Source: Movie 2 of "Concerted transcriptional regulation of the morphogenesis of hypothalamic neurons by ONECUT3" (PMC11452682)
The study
The authors ask what ONECUT3 does in neurons of the hypothalamus, using mouse tissue, cultured cells and C. elegans. In culture they transfect mouse Neuro-2a cells, which do not make ONECUT3 protein themselves, with an Onecut3 plasmid or a control plasmid, with or without ITX3 (50 µM), an inhibitor of the N-terminal RhoGEF domain of TRIO.

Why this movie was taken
It is one of four live-cell movies (Movies 1-4) comparing these conditions. The condition is not stated for each movie; from the order in the text this one is probably control-transfected cells with ITX3, but this is unsure. A single field of living cells is filmed in an IncuCyte SX5 with a 20x objective, in grey transmitted light; there is no fluorescent marker. The printed clock runs from 0 d 0 h to 4 d 20 h, about 1 h per frame. No scale bar.

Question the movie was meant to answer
How do cell number, shape, movement and neurites change over nearly five days in this condition, for comparison with the other three?

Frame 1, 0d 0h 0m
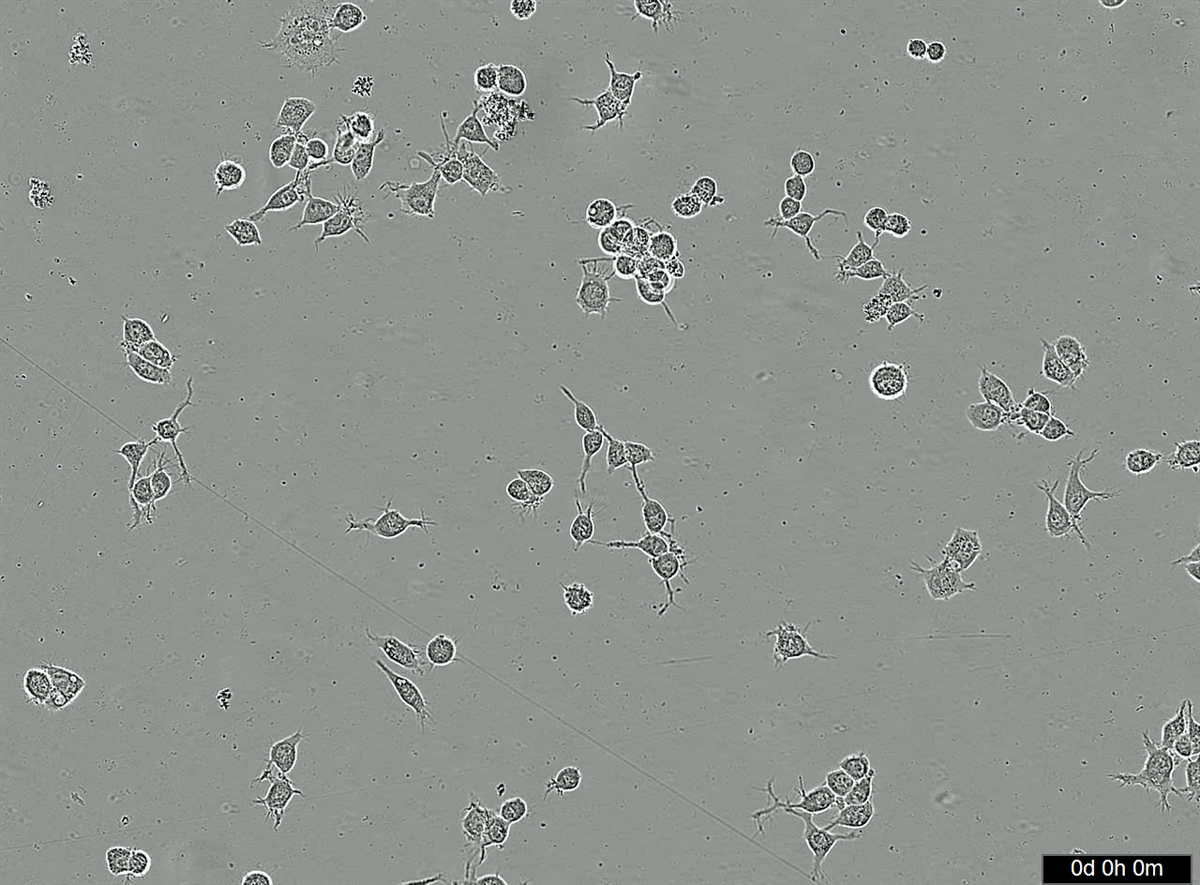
These are Neuro-2a cells, a mouse neuroblastoma line that keeps dividing yet can behave like an immature neuron, pushing out neurites when actin and microtubules advance together at the cell edge. Known work places TRIO upstream of this: its N-terminal GEF domain loads RhoG and Rac1 with GTP, which drives actin-based protrusion. ITX3 blocks that domain. If this is the control-plasmid plus ITX3 condition, which is unsure, the movie tests how cells without ONECUT3 grow, move and extend neurites when this input is reduced.

At the start the culture is sparse, with roughly a hundred cells, many touching in pairs and small groups that are probably sisters of recent divisions or cells that stuck together at plating. Most are already attached, and their shapes are mixed: some are polygonal and fringed with fine filopodia-like spikes, some are spindle-shaped, and a minority carry tapering processes one to a few cell bodies long. The actin machinery can therefore still build protrusions, although a single frame cannot say whether these formed before any drug acted. Smooth round cells may be entering mitosis or only loosely attached, while a few granular, fragmented clumps are probably dead cells. Wide bare substrate leaves room for division, migration and outgrowth.

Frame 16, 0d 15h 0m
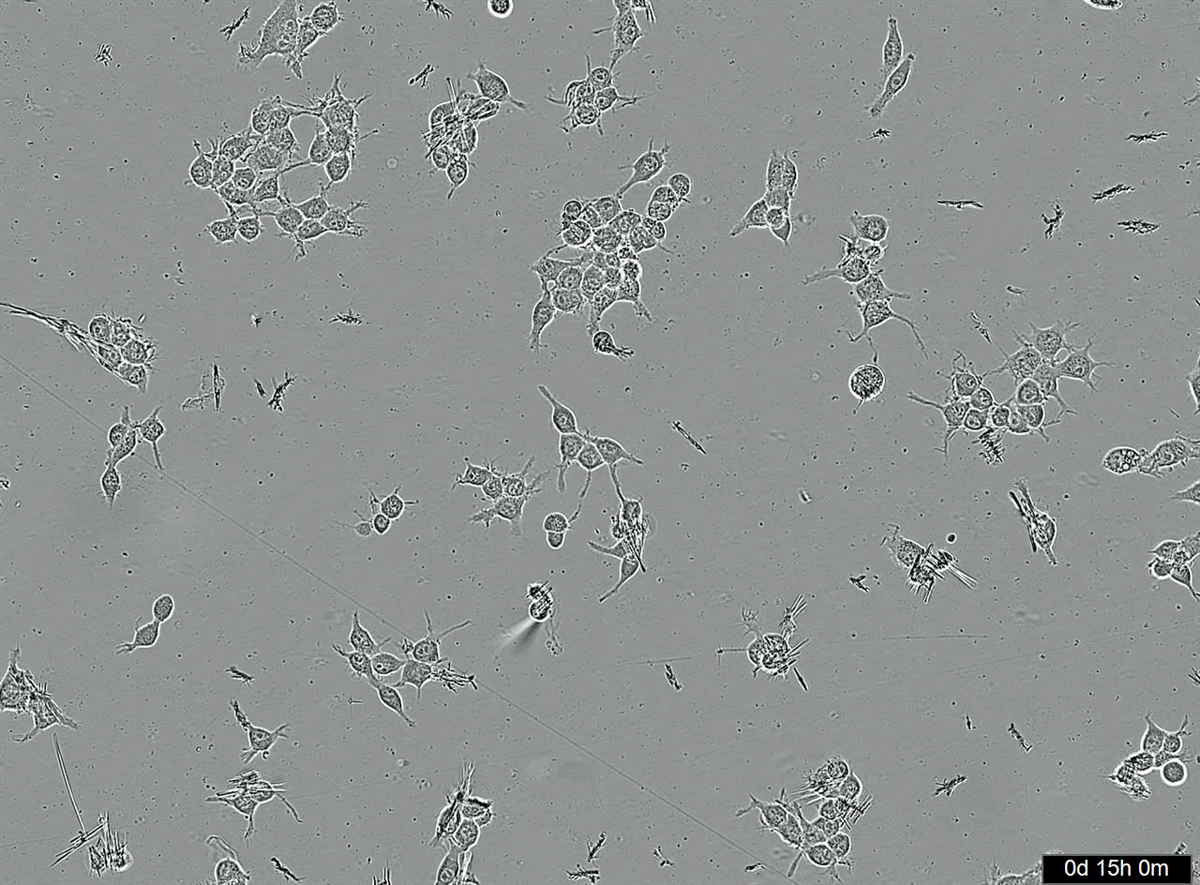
The cells finish attaching and keep cycling, so clusters grow by division while staying cohesive, and the upper-left group roughly doubles to about 20 cells. Two touching round cells near the upper edge spread into a spindle-shaped pair. Division speed differs widely. One bipolar cell withdraws its neurites, stays round from about 5 to 10 h, blebs at 11 h and by 12 h has left unequal bodies: a spiky cell, a small round one and a flat fragment. Mitosis usually takes about an hour, so this looks like a delayed, abnormal division. In contrast, a cell on the left leaves its group at 11–12 h trailing a long thin process, moves several cell lengths, loses the process by 13 h, is round at 14 h and is two elongated cells at 15 h. A general mitotic delay is therefore unlikely.

Most processes remain short spikes. Actin and microtubules still support long ones, but these are transient and are dismantled before division.

Stiff, straight needles also grow on bare substrate and on cells from the first hours. They form in only two of the four movies, as expected if they are crystals of poorly soluble ITX3. That supports a drug condition, although precipitation would lower the dissolved dose. They should not be counted as neurites.

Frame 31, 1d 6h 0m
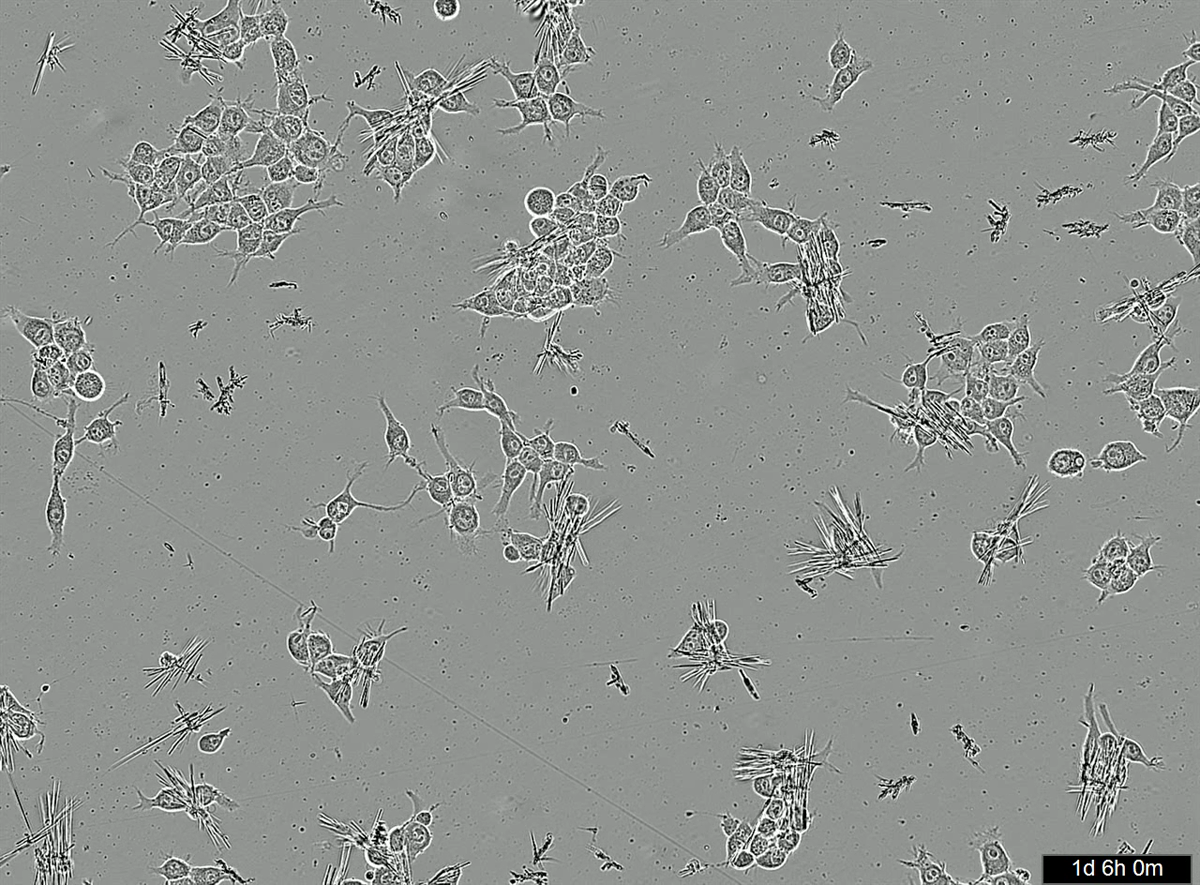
The Neuro-2a culture keeps proliferating, and its islands expand by division and by joining neighbours. The upper-left island grows from about 20 cells to about 30. Two of its cells become round by 20 h, and smaller round cells sit nearby soon after; this brief rounding argues against a general mitotic delay. Toward the upper right, one cell divides by 18 h. The daughters stay round until about 1 d 2 h, then spread as the groups around them link up by 1 d 4 h. One granular round cell shrinks and is gone by about 1 d, probably dead.

Neurite outgrowth remains possible but uncommon: a cell left of centre extends a process over several hours that reaches the neighbouring group by 1 d 6 h. Residual TRIO activity or other Rac activators could sustain this.

Needle sheaves enlarge mainly on cells, while most crystals on bare substrate barely change. Sheaves also travel. One leaves its cells by 20 h without visible damage; others float above the culture at 20 h, and one rests on the left-of-centre cell at 21 h and is gone by 22 h with the cell intact. The needles are therefore not cell processes, and sheaves on cells may settle as well as grow. Cells inside dense sheaves cannot be scored reliably.

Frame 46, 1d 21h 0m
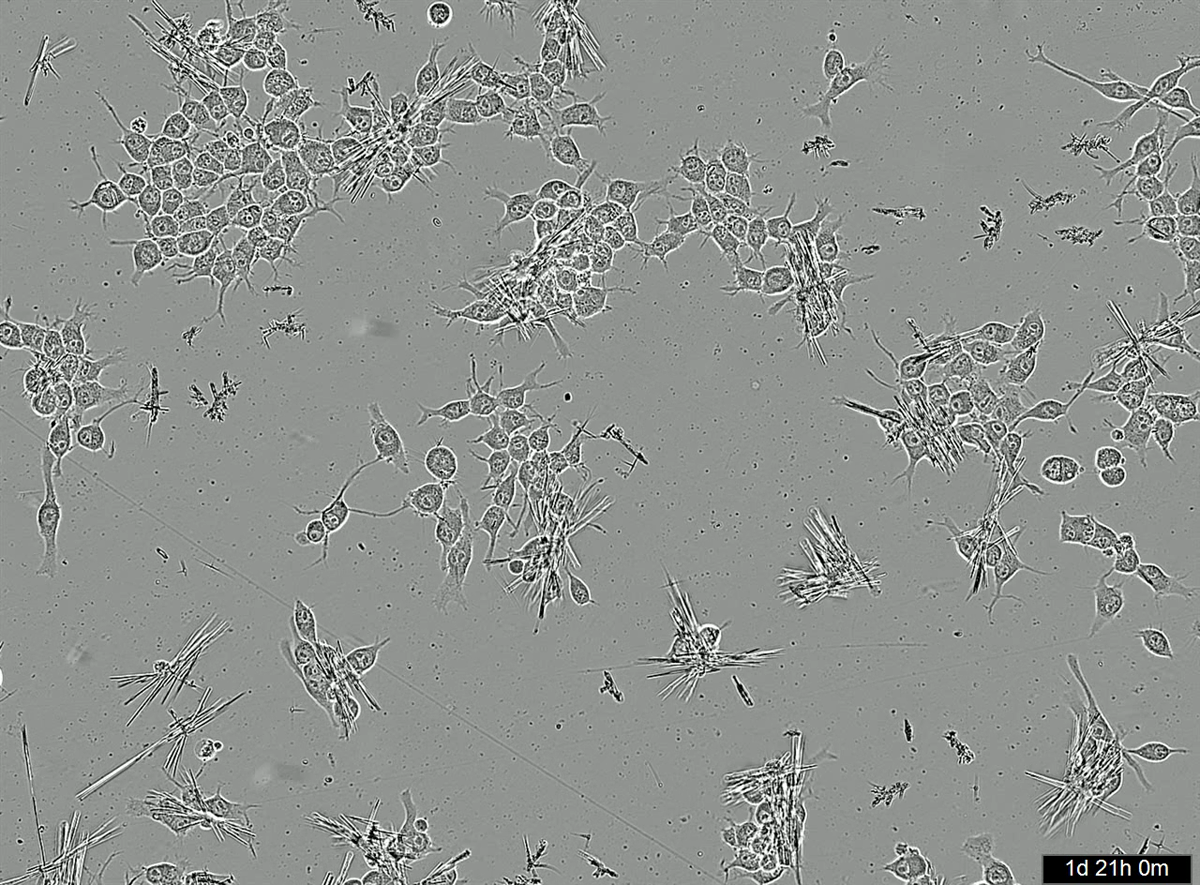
The cells keep cycling, so the upper-left island fills an internal gap, reaches roughly 50 cells and joins its needle-bearing neighbour. Several of its cells are round at 1 d 14–16 h and flattened again by 1 d 18 h, consistent with brisk mitoses. On the right, a compact group rounds up with blebs at about 1 d 10 h, gains cells, then spreads into a loose chain by 1 d 16 h. Nearby, another cell is round from about 1 d 11 h but becomes two daughters only at 1 d 18 h. Seven hours of rounding suggests that mitosis stalls in some cells, or that this one had lost adhesion before dividing.

Some outgrowth now lasts. The cell left of centre keeps its earlier process in contact with the neighbouring group throughout, and a second process lengthens until it meets another cell by 1 d 21 h. Adhesion and microtubule entry probably stabilise them. Most cells still bear only short spikes.

The central island draws a separate needle clump onto its edge by 1 d 11 h, probably by cell traction. Earlier sheaf enlargement on cells may therefore partly reflect collecting, not just crystal growth.

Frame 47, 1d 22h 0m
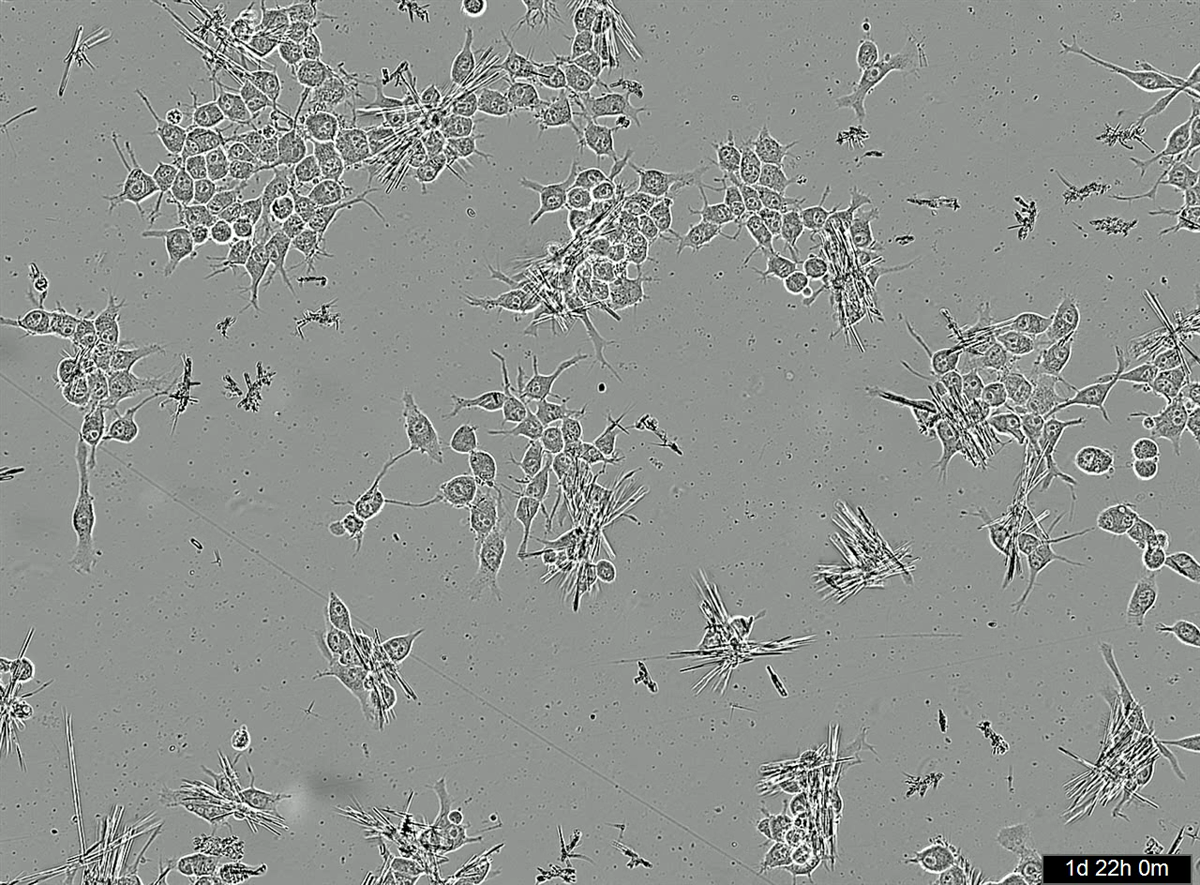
The Neuro-2a cells are still cycling, with three probable divisions within this single hour. Beside the needle sheaf right of centre, one large oval cell is replaced by two round daughters. The large round cell left of the central group becomes two cells already regaining shape, and an oval cell at the lower edge of the upper-left island becomes a round pair. These quick transitions weaken the idea of a general mitotic delay. Respreading varies, because the isolated right-hand pair is still round about 4 h after it appeared.

An angular cell in the lower-right chain draws in its corners and rounds, and a teardrop cell on the central sheaf loses its tail. Both probably raise cortical tension, perhaps before mitosis. The left-of-centre cell keeps both contacting processes.

Two loose sheaves at lower left disappear while cell-bound ones remain, probably dislodged. The common displacement of the cells is a field shift, not migration.

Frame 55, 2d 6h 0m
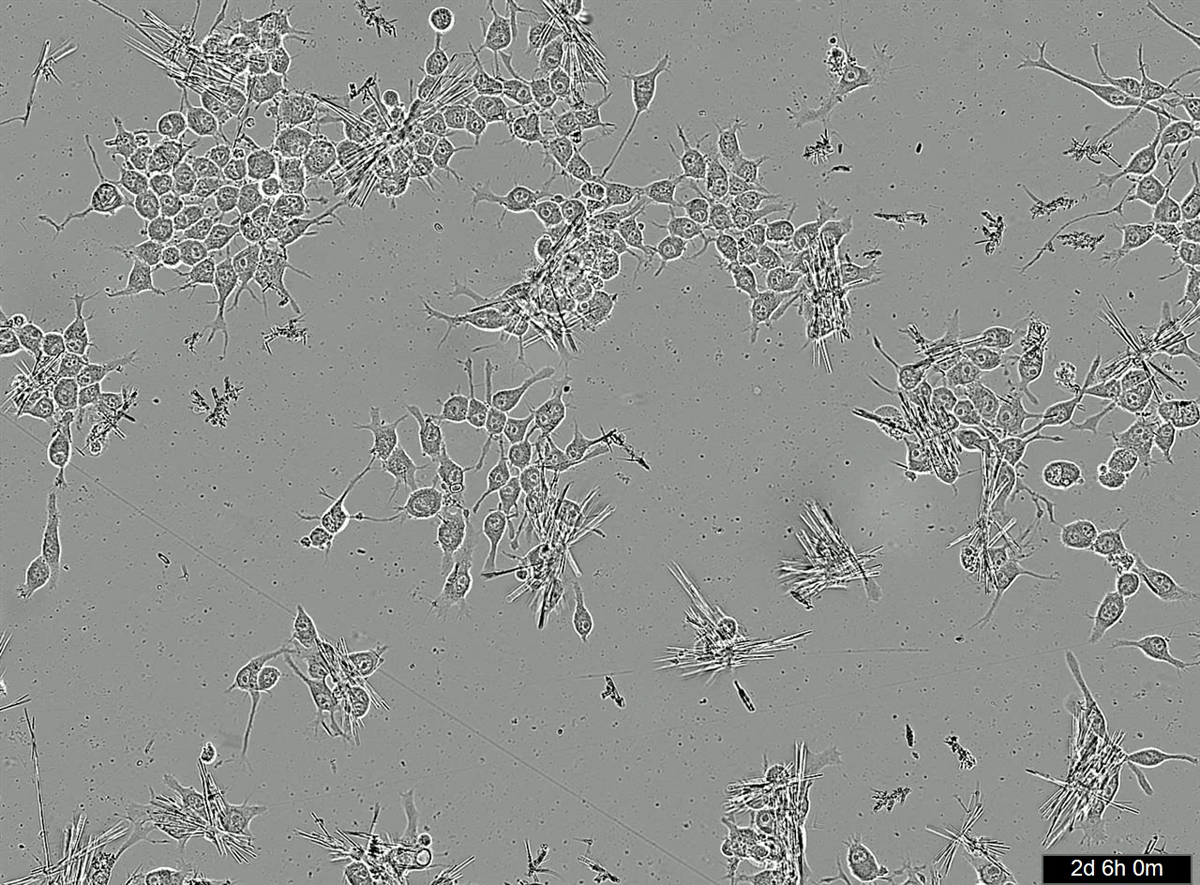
The Neuro-2a cells now combine fast division with more durable outgrowth. The neighbour contacted by the left-of-centre cell rounds, becomes two round daughters by 2 d 3 h and has spiky, spread daughters by 2 d 6 h. The contacting process persists, so its adhesion probably survives its target's division. The bipolar cell at far left loses its link to its group, is round at 2 d 5 h, and appears as two elongated cells an hour later. In contrast, the isolated right-hand pair remains rounded, suggesting local weak spreading rather than arrested mitosis.

A cell on the outer edge of the upper-left island extends a process from about 2 d 1–2 h and keeps it to 2 d 6 h. A spindle cell above the central island now trails a long, thin process back to it. Neurite formation is therefore not abolished, although drug exposure remains uncertain.

Islands link into chains. The left group draws the clump beside it onto a cell, strengthening the traction explanation, while another sheaf appears over its cells by settling, collecting or growth.

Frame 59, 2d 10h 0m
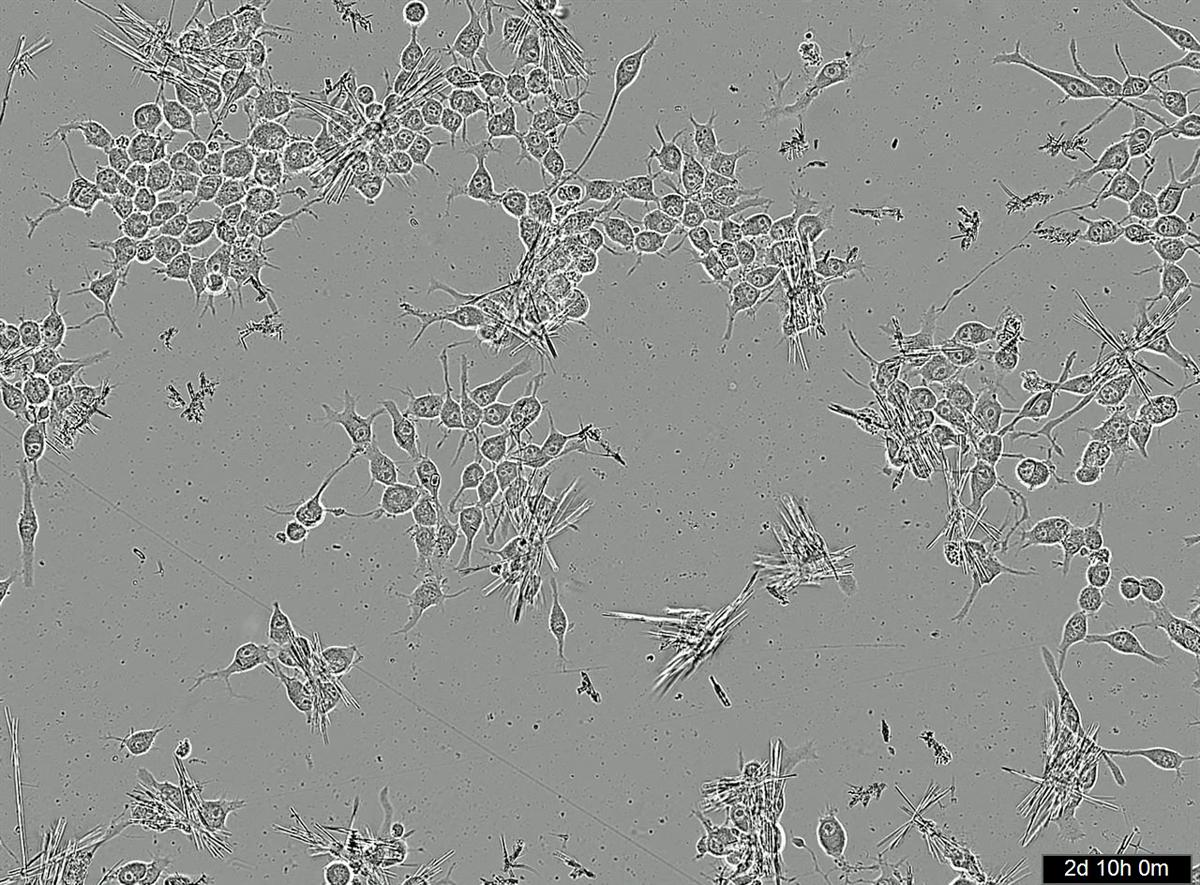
The Neuro-2a cells move between neurite-bearing and mitotic states within hours, so protrusions are dismantled for division rather than permanently lost. At the lower edge of the upper-left island, one cell withdraws its long process and is round by 2 d 10 h, probably entering mitosis. In the central lower group a spread cell is round at 2 d 7 h and is two cells an hour later; at far right another is round at 2 d 9 h and is replaced by two daughters an hour later. The right-hand pair, now touching the chain above it, stays round, an exception.

Outgrowth strengthens. A neurite from the upper-right chain lengthens to the edge of the cluster below, and the spindle cell above the central island stretches its trailing process. An island cell below it swings its leading process toward the upper-left group. At lower left, a cell sends a long process that reaches the needle-covered clump below by 2 d 7 h. The process is gone an hour later, and a cell body then moves about four cell lengths, off to one side of where it had pointed, and detaches by 2 d 10 h. The body did not simply follow its process, so retraction and a new front probably drove this move. Protrusion and motility persist here, though effective TRIO inhibition remains unproven.

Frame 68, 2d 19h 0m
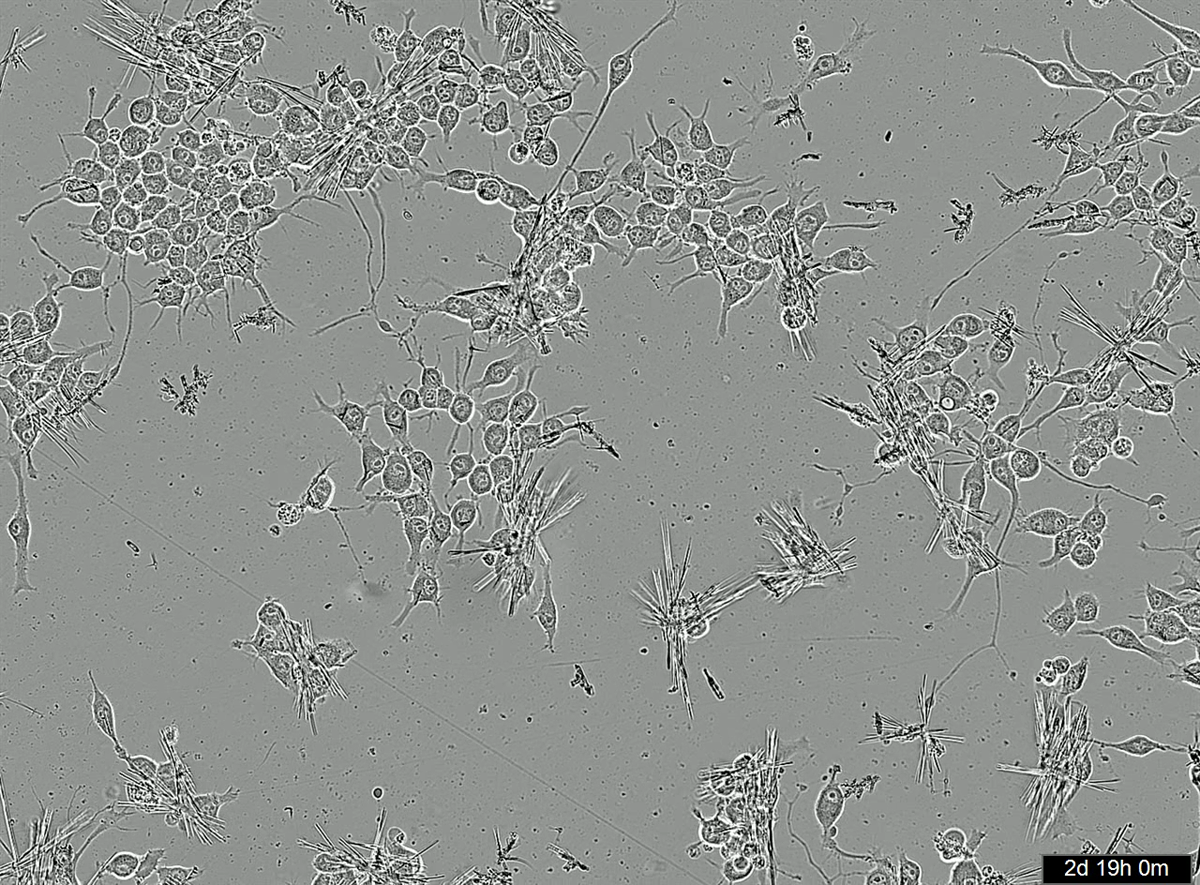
The Neuro-2a cells now build much longer neurites, spanning several cell diameters. Below the needle-covered lobe of the upper-left island, a short process at 2 d 14 h advances by one cell diameter per hour or slightly more. By 2 d 18 h two thin processes run side by side, meeting near a small swelling from which fine branches spread an hour later. Another grows from the island's lower edge to the left group, and the right-hand cluster sends out several, one forked at its tip. Such shafts probably depend on microtubules, with actin-rich tips exploring and branching. Residual Rac activity, falling dissolved drug or depleted serum could explain this late surge; the movie cannot separate them.

Outgrowth is still reversible: a cell on the lower-left clump extends, shortens and again extends a long process from 2 d 13 h to 2 d 16 h, then withdraws it by 2 d 18 h. The left-of-centre cell rounds from about 2 d 14 h and by 2 d 16 h has lost one of its two long-held contacts, its process swinging free, while the other persists.

Some cells probably die. One inside the upper-left island becomes a granular cluster by 2 d 13 h, and the small round companion of the left-of-centre cell breaks up from 2 d 15 h and is a granular ball by 2 d 17 h, while most surrounding cells stay intact.

